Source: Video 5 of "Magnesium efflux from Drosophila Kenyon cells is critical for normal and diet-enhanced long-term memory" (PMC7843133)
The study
The authors study how dietary magnesium and a magnesium transporter gene, unextended (uex), relate to olfactory memory in adult flies, and image magnesium in the Kenyon cells (KCs) of the mushroom body.

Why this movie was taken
It is part of testing the genetically encoded magnesium sensor MagIC in the fly brain. An explanted brain (c739/+; UAS-MagIC/+, no uex mutation) expresses MagIC in αβ KCs. For these tests brains sat in saline (already 4 mM MgCl2) with digitonin to permeabilise cells. 20 mM MgCl2 is added to the bath during the recording. Left panel, Venus (green), the magnesium-sensitive part of MagIC; right panel, mCherry (red), its other fluorescent part, recorded for comparison. The methods describe confocal imaging with a 20x air objective at 0.5 Hz, about 60 s of baseline before addition, then 15-20 min. The related figure shows the level of the KC cell bodies; whether this is the same plane is not stated. Playback timing, moment of addition and scale are not given.

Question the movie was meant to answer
Does the fluorescence in each channel change when MgCl2 is added, and if so how and when?

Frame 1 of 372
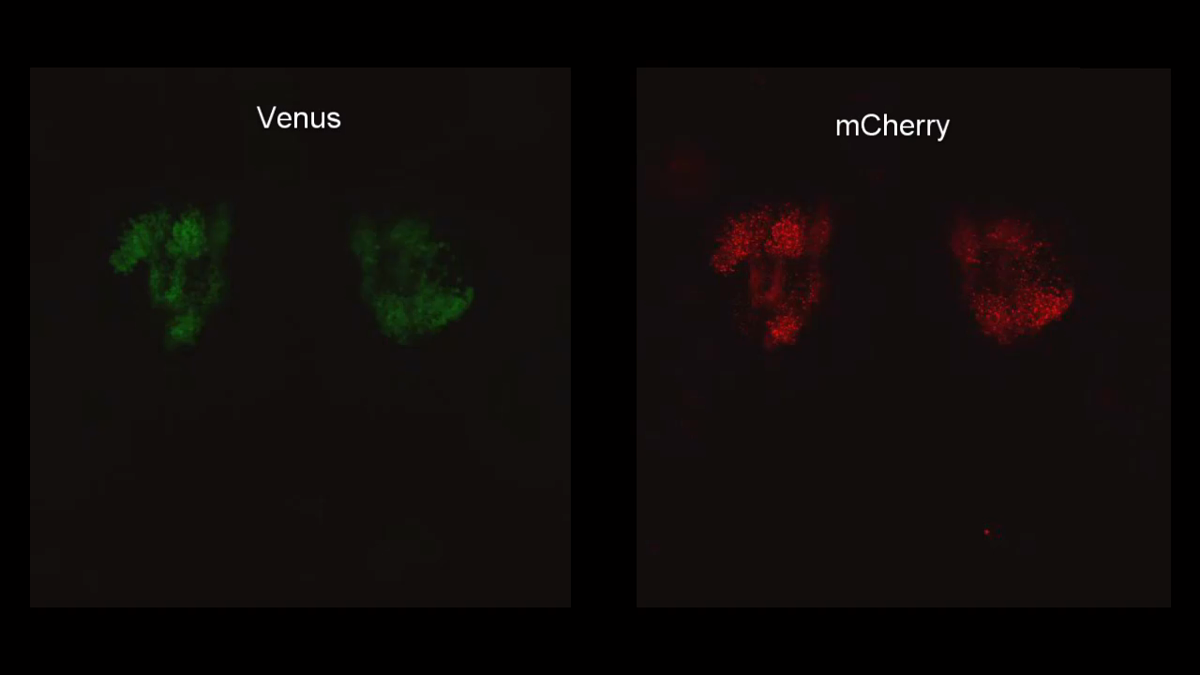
The αβ Kenyon cells on both sides of this explanted brain carry MagIC and are probably still at baseline, equilibrating with 4 mM Mg2+ saline, although the moment of addition is not marked. Kenyon cells are the mushroom body's intrinsic neurons. Their somata pack around the calyx, where their dendrites receive olfactory input, and their axons run to the lobes where odour memories are stored. Here the labelled cells form separate granular clusters around darker spaces, joined by thinner strands. That fits somata around calyx neuropil with some neurite bundles, perhaps grouped by their four founder neuroblasts, but the plane is uncertain.

Intact neurons hold free Mg2+ near a millimolar through transporters, buffering and ATP binding. Digitonin opens cholesterol-rich plasma membranes, so bath Mg2+ should bypass much of that control. In MagIC, Mg2+ binding to a CorA-derived domain is known to brighten Venus, with mCherry as a reference. The 20 mM addition therefore tests the sensor more than natural transport.

Venus is modest and diffuse within clusters, so the sensor remains in the cells. mCherry marks the same clusters but is more punctate, probably because it survives in lysosomes where Venus is quenched or degraded. Each channel therefore needs comparison with its own baseline.

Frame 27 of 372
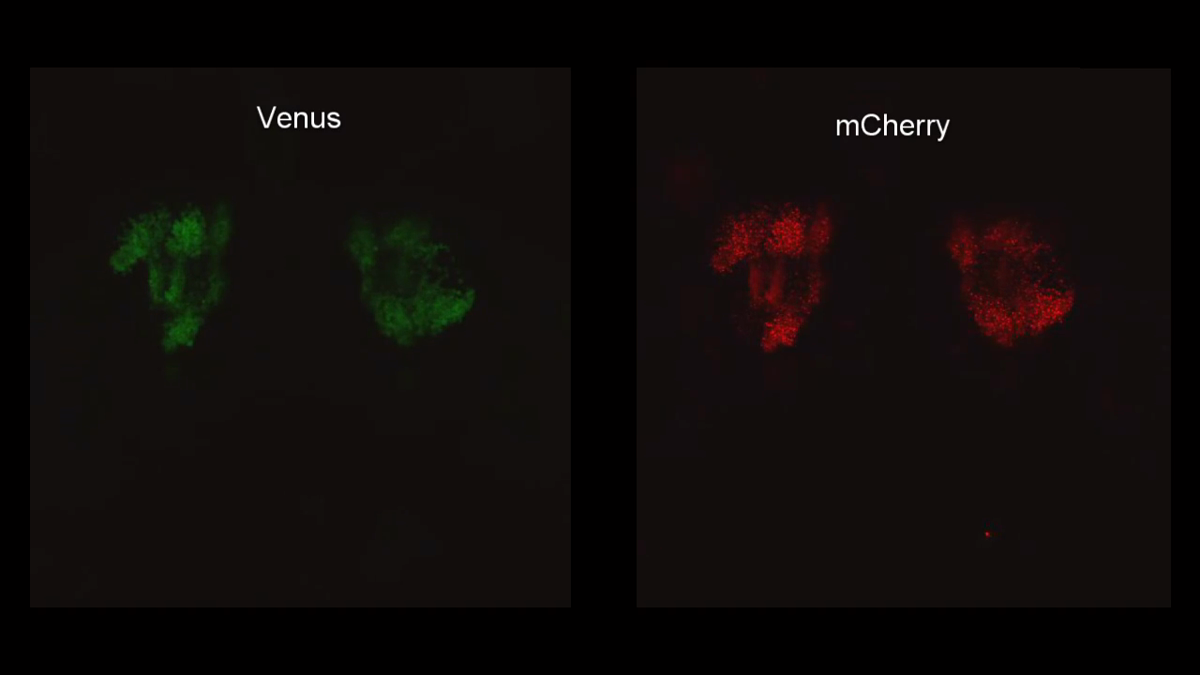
The Kenyon cells show no clear Mg2+ response yet. The cell groups on the medial side of each calyx gradually become more distinct in Venus and mCherry alike, while the neurite-like strands and some lateral somata change their detail. Mg2+ binding should raise Venus selectively, so a shared, local change more probably means the soft explant is settling or swelling slightly, bringing different somata into the focal plane. Venus may be marginally brighter in places, but not separably from this shift.

This fits baseline: if each movie frame were one 0.5 Hz acquisition, about 52 s would have passed, just short of the usual 60 s addition, though playback timing is unknown.

Neither fluorophore drains from the clusters. Digitonin pores can pass large proteins as well as ions, so retention suggests that permeabilisation is mild or incomplete this deep in the tissue, or that MagIC is held inside. The persistent mCherry puncta remain compatible with sensor in lysosomes, whose cholesterol-poorer membranes digitonin tends to spare.

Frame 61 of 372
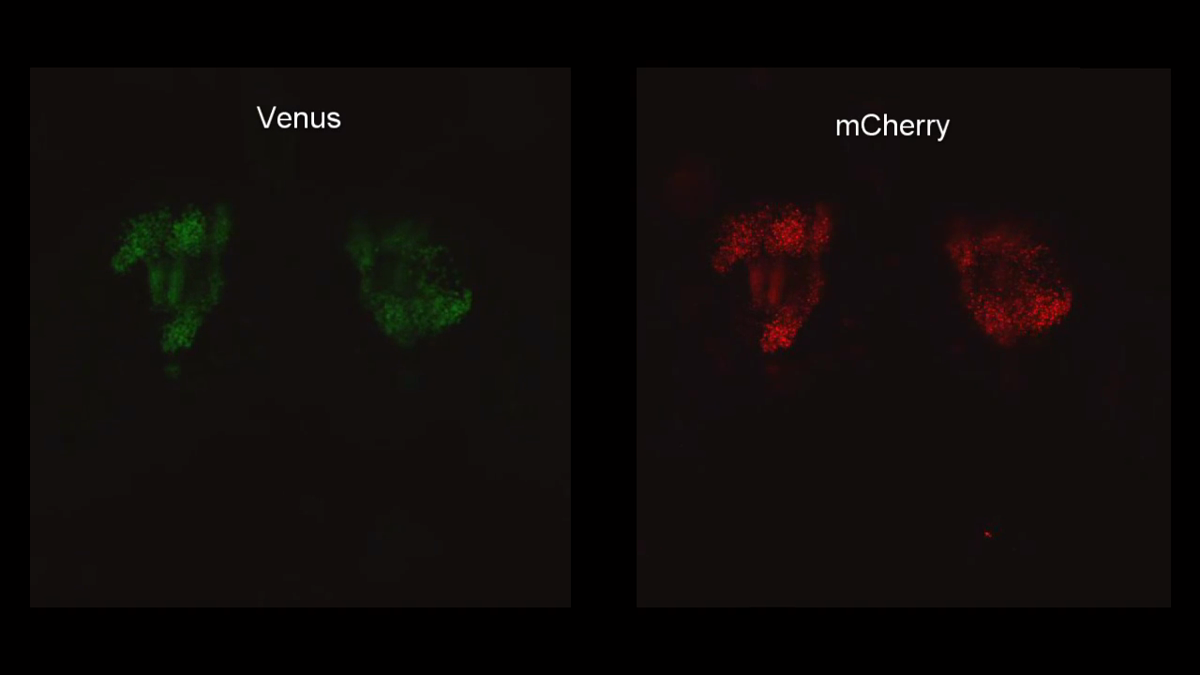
The Kenyon cells have been in the added Mg2+ for about a minute, if each frame is 2 s, but most do not yet report it. The "+MgCl2" label shows from frame 32 to 52, just after the last note, close to the usual 60 s of baseline.

Venus has instead dimmed by roughly 10-15% in most cell groups and breaks from a diffuse glow into soma-like grains. mCherry also sharpens and dims in many of the same groups, though usually less. A faint patch keeps emerging beyond one cell group in both channels, and the opposite cluster shifts its outline in both. Tissue moving through the focal plane probably explains much of this and could hide a small sensor response. The extra Venus loss could be bleaching, a small acidification, or soluble sensor escaping, since digitonin is known to release cytosolic proteins (PMC12418099). Only in the neurite-like bundles has Venus stopped falling and begun, barely, to turn up.

Free Mg2+ would cross tens of micrometres in seconds, so diffusion alone hardly explains the delay. Bath mixing, the glial barrier and incompletely permeabilised membranes probably slow entry. Partial sensor saturation, if 4 mM Mg2+ had already entered, could limit the size of the rise.

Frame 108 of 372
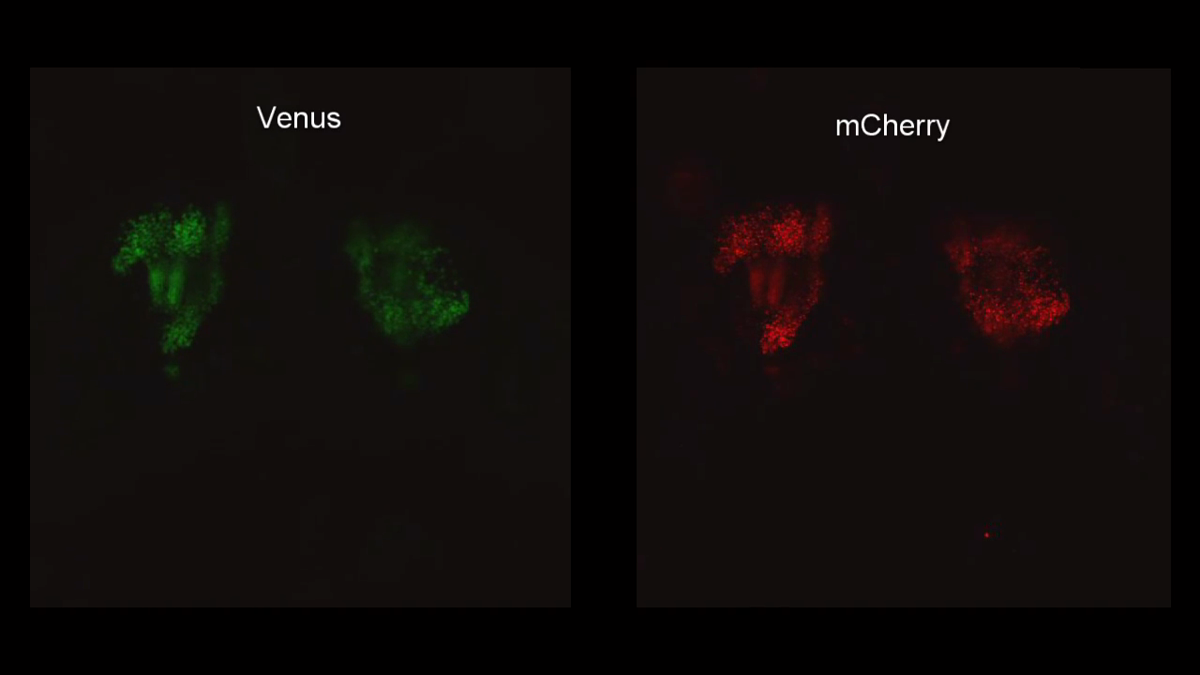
The Kenyon cells now appear to be taking up Mg2+, and they do so in sequence. On one side of the brain the neurite-like bundles lead, with Venus up by about 60% since the last note while their mCherry gains only about 5%. The somata adjoining them follow with a rise of 20-26%. The soma group at the far end of the bundles has hardly changed. In the opposite mushroom body Venus rises only about 5-12%, but mCherry falls there as the tissue shifts, so relative to mCherry most of its groups gain about as much as the first responding somata. The bundles barely move, so refocusing explains little of their rise.

Venus creeps up over the whole interval, about 90 s if each frame is 2 s, rather than jumping. Mg2+ binding is unlikely to be that slow, so entry through the tissue and partly permeabilised membranes probably sets the pace, and the sequence suggests that access differs from place to place. The bundles may lead because thin neurites have much membrane per volume, because they lie nearer the bath, or because their sensor is diffuse and cytosolic rather than lysosomal. The rise also argues against a fully saturated sensor. A pH shift could brighten Venus too, and this movie cannot exclude it.

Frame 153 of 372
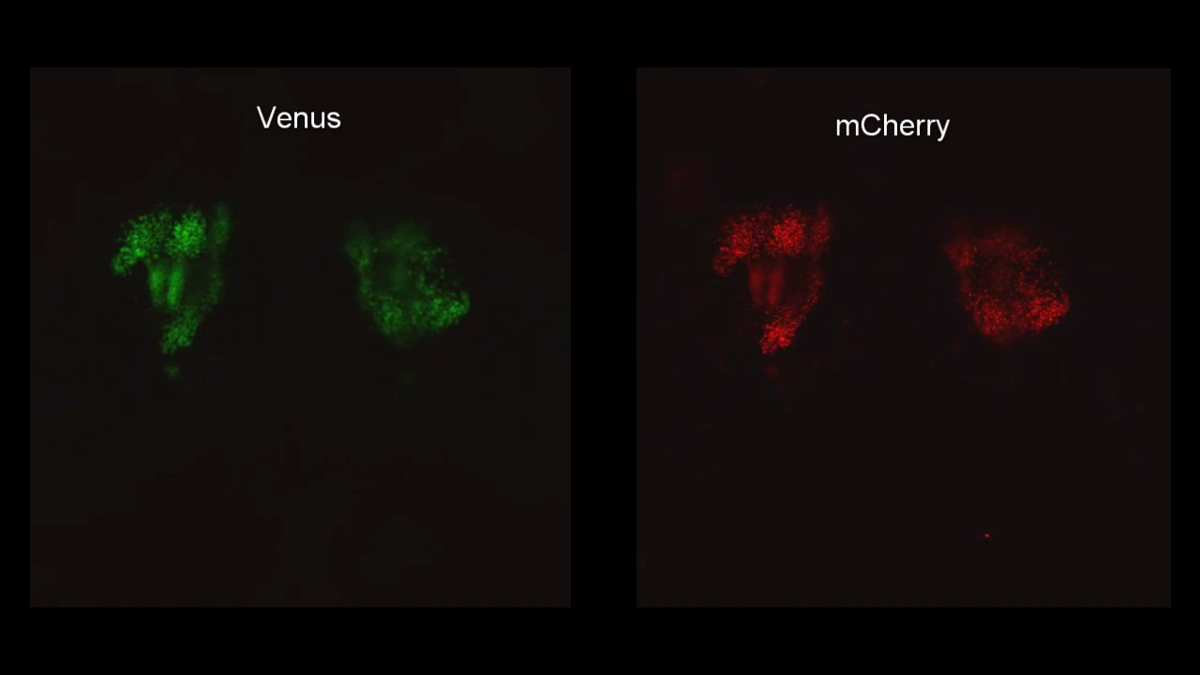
The αβ Kenyon cells keep gaining Mg2+, probably still by slow entry from the bath. Venus climbs a further 30% or so in the leading bundles and by about 35% in the somata next to them, so these somata are catching up. The soma group at the far end of the bundles has now begun to respond too, by some 15%. Outlines and grain hold nearly still, so movement explains this rise less well than before.

mCherry rises by only about 5-10% in the bundles and adjoining somata and is nearly level in most other groups. Both fluorophores belong to one sensor protein, so more sensor in focus, or cells shrinking in the more concentrated saline, should brighten both by similar fractions. Such an effect, or a little Venus light reaching the mCherry detector, may add the small shared part. The much larger Venus gain suggests that each Venus is becoming brighter, as expected from Mg2+ binding.

The opposite mushroom body gains about 20% in Venus with slightly falling mCherry. Its absolute glow stays lower, but its gain relative to mCherry, about 20%, nearly matches that of the bundles, so its cells need not handle Mg2+ differently. No general plateau is evident roughly four minutes after addition, if each frame is 2 s, so Mg2+ in these cells has probably not yet equilibrated with the bath.

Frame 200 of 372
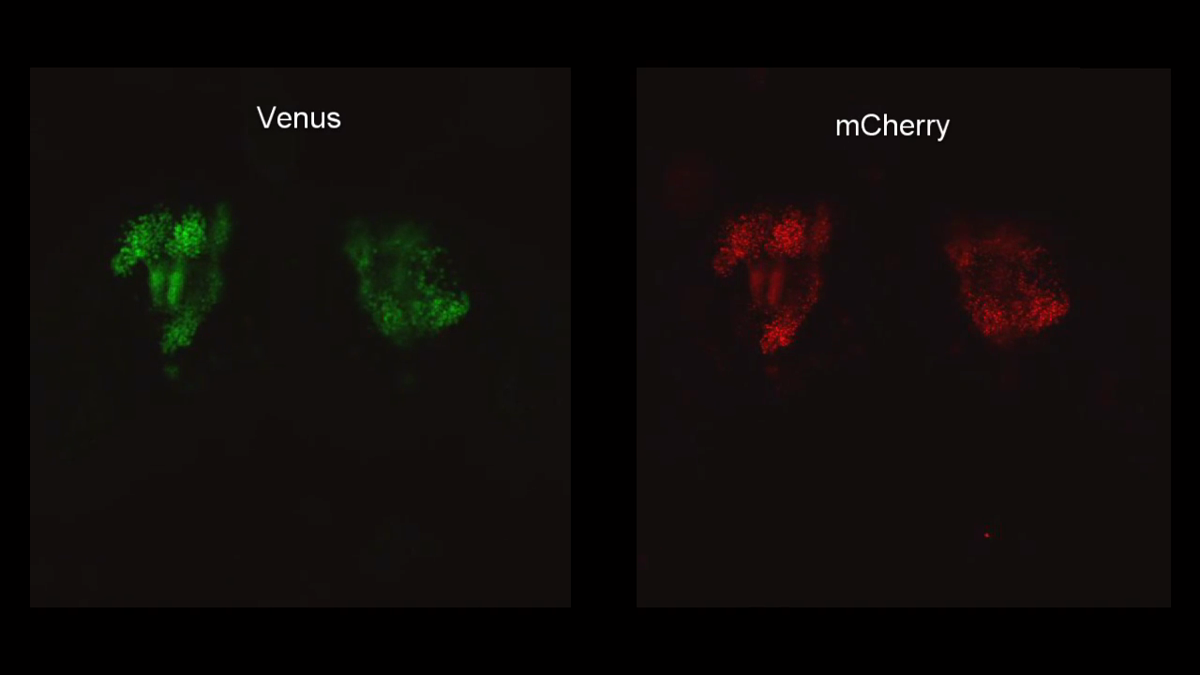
The neurite-like bundles are approaching a steady Mg2+ signal while the αβ Kenyon cell bodies are still filling. Venus gains only about 3-14% in the two bundles, but about 15-20% in the somata next to them, in the late soma group at their far end, and in the lower somata of the opposite mushroom body. mCherry stays level within about 5% in the same, nearly motionless structures, so the Venus rise is not a focus effect. If each frame is 2 s, this is five to six minutes after addition.

The order suggests that the structures which responded first are nearing equilibrium with the bath, while others catch up. That fits restricted access better than a lasting difference in Mg2+ handling between the two sides.

Sensor saturation may also contribute to the slowing in the bundles. In other work MagIC binds Mg2+ with a dissociation constant of a few millimolar, so at 20 mM most binding sites would be occupied and further Mg2+ would add little light. Venus bleaching could likewise flatten the curve, so levelling does not prove that Mg2+ entry has stopped.

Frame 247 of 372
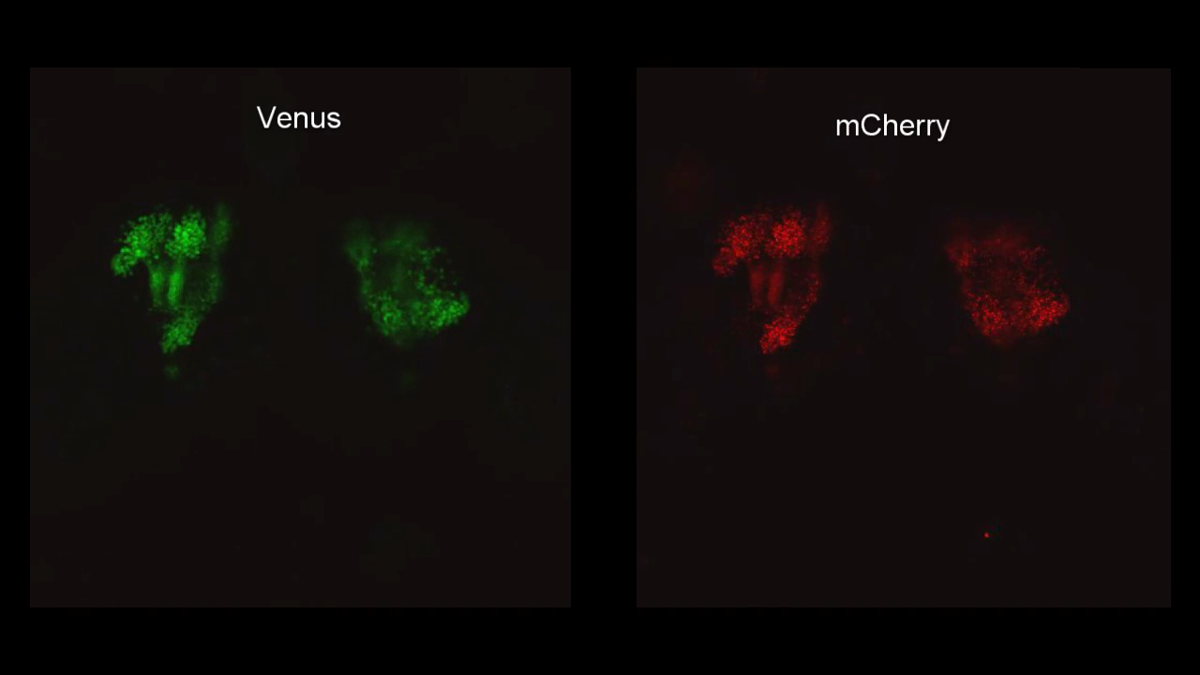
Some αβ Kenyon cell compartments have reached a near-steady Mg2+ signal while others still lag well behind. Venus is level in the neurite-like bundles and gains only about 5% in the adjoining somata. It still climbs by about 15% in the soma group at the far end of the bundles and by 11-14% in the opposite lower somata. mCherry there changes by no more than a few percent, and little moves. If each frame is 2 s, this is roughly seven minutes after addition.

Where the signal is sustained, Mg2+ is probably not being cleared from the cytosol. Intact neurons can extrude excess Mg2+, but with membranes opened by digitonin, leak from a 20 mM bath would probably outrun any transporter, especially if ATP and the Na+ gradient have run down. Sensor near saturation would look the same, and could hide a modest fall in Mg2+.

The late groups strengthen the idea of delayed filling, and because one lies in the same mushroom body as the early bundles, the delay is not simply a property of one side. Poorer access for Mg2+ or digitonin, perhaps deeper in the tissue, is the likeliest reason. Raw brightness cannot rank Mg2+ between groups, because sensor amount and depth also set it.

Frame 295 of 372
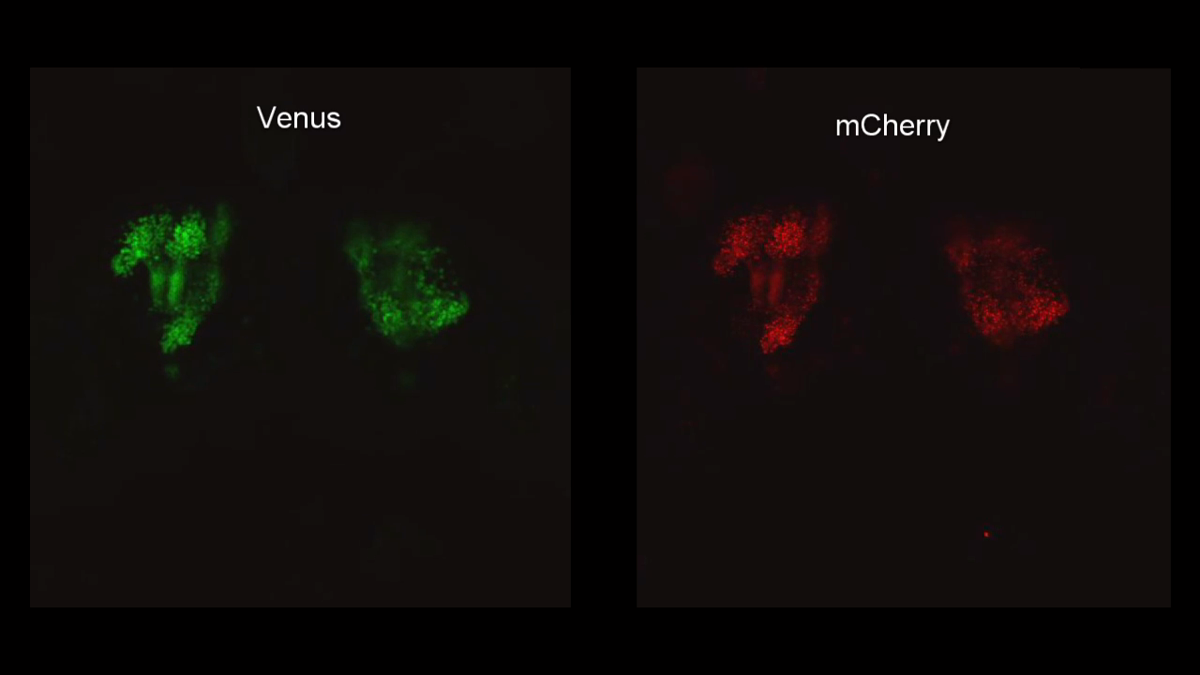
The late αβ Kenyon cells are now the ones filling with Mg2+. The soma group at the far end of the bundles brightens by about 20% in Venus while its mCherry stays level, a rise as steep as in any earlier interval for these cells. In the opposite mushroom body the medial part of the lower somata gains about 12% and the lateral part only 4%. Elsewhere Venus has levelled: the adjoining somata change by 2-3%, and the bundles dim slightly in both fluorophores.

If each frame is 2 s, this is almost nine minutes after addition, so neighbouring groups of the same cell type differ by minutes in when they respond. Free Mg2+ diffuses across such distances in seconds, so distance from the bath alone cannot explain it. Digitonin probably opened these cells later or less completely, perhaps because the detergent is held up by cholesterol-rich membranes and glia on its way in. A local focus change is unlikely, because it would have changed mCherry as well.

The shared slight dimming of the bundles points to bleaching, leakage of soluble sensor or small drift, not to loss of Mg2+, which should lower Venus selectively.

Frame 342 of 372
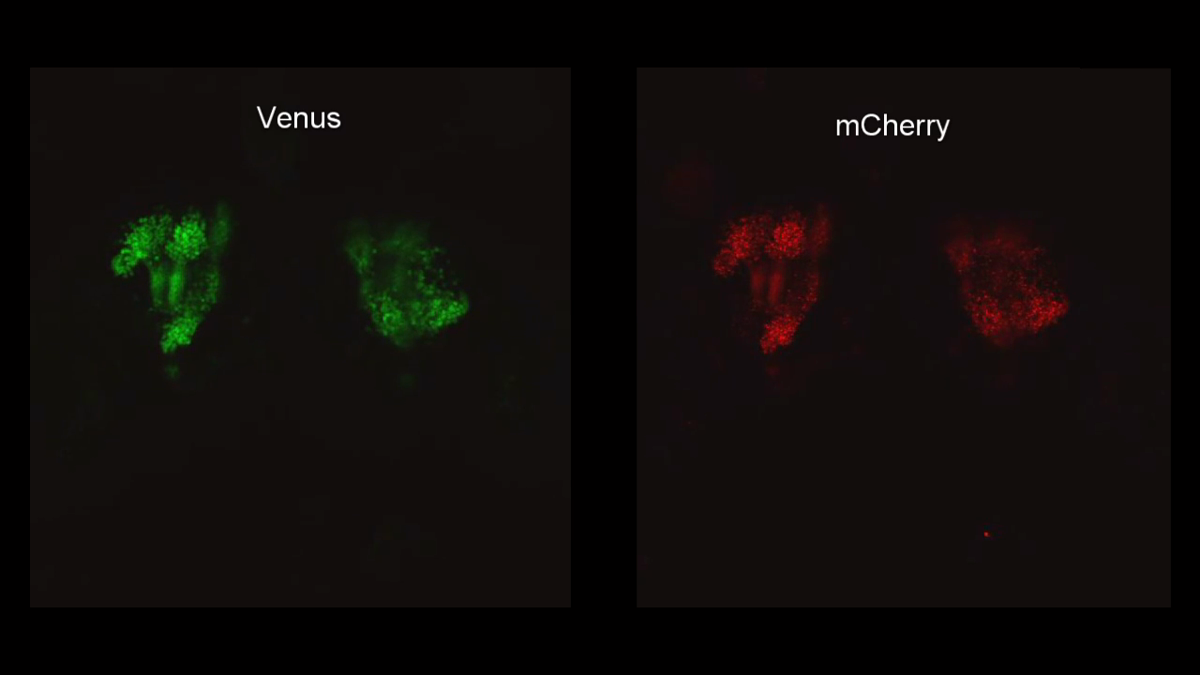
The last αβ Kenyon cells are completing their Mg2+ response. Venus in the soma group at the far end of the bundles rises by another 16-18% and is now about as bright as in the early somata, with mCherry nearly unchanged. Other groups sit on their plateau: Venus is level in the early somata, changes by no more than about 3% in the opposite lower somata, and falls by a few percent in the bundles, where mCherry falls similarly. If each frame is 2 s, this is about ten minutes after addition.

The groups that filled first show no sign of restoring their earlier Mg2+ level, as expected if permeabilised membranes keep their cytosol coupled to the bath, although a near-saturated sensor would hide a modest recovery. The late group reaches a similar roughly twofold gain in Venus relative to mCherry. That suggests a common endpoint, set by the bath or by the sensor's range, approached at different speeds.

A matched balance between bleaching and continued Mg2+ entry could also hold Venus level, because the two fluorophores bleach independently, but it would have to hold for minutes in several groups, so a true plateau is simpler. Chelating Mg2+ afterwards would test whether the signal is reversible, and a pH control would test its specificity.

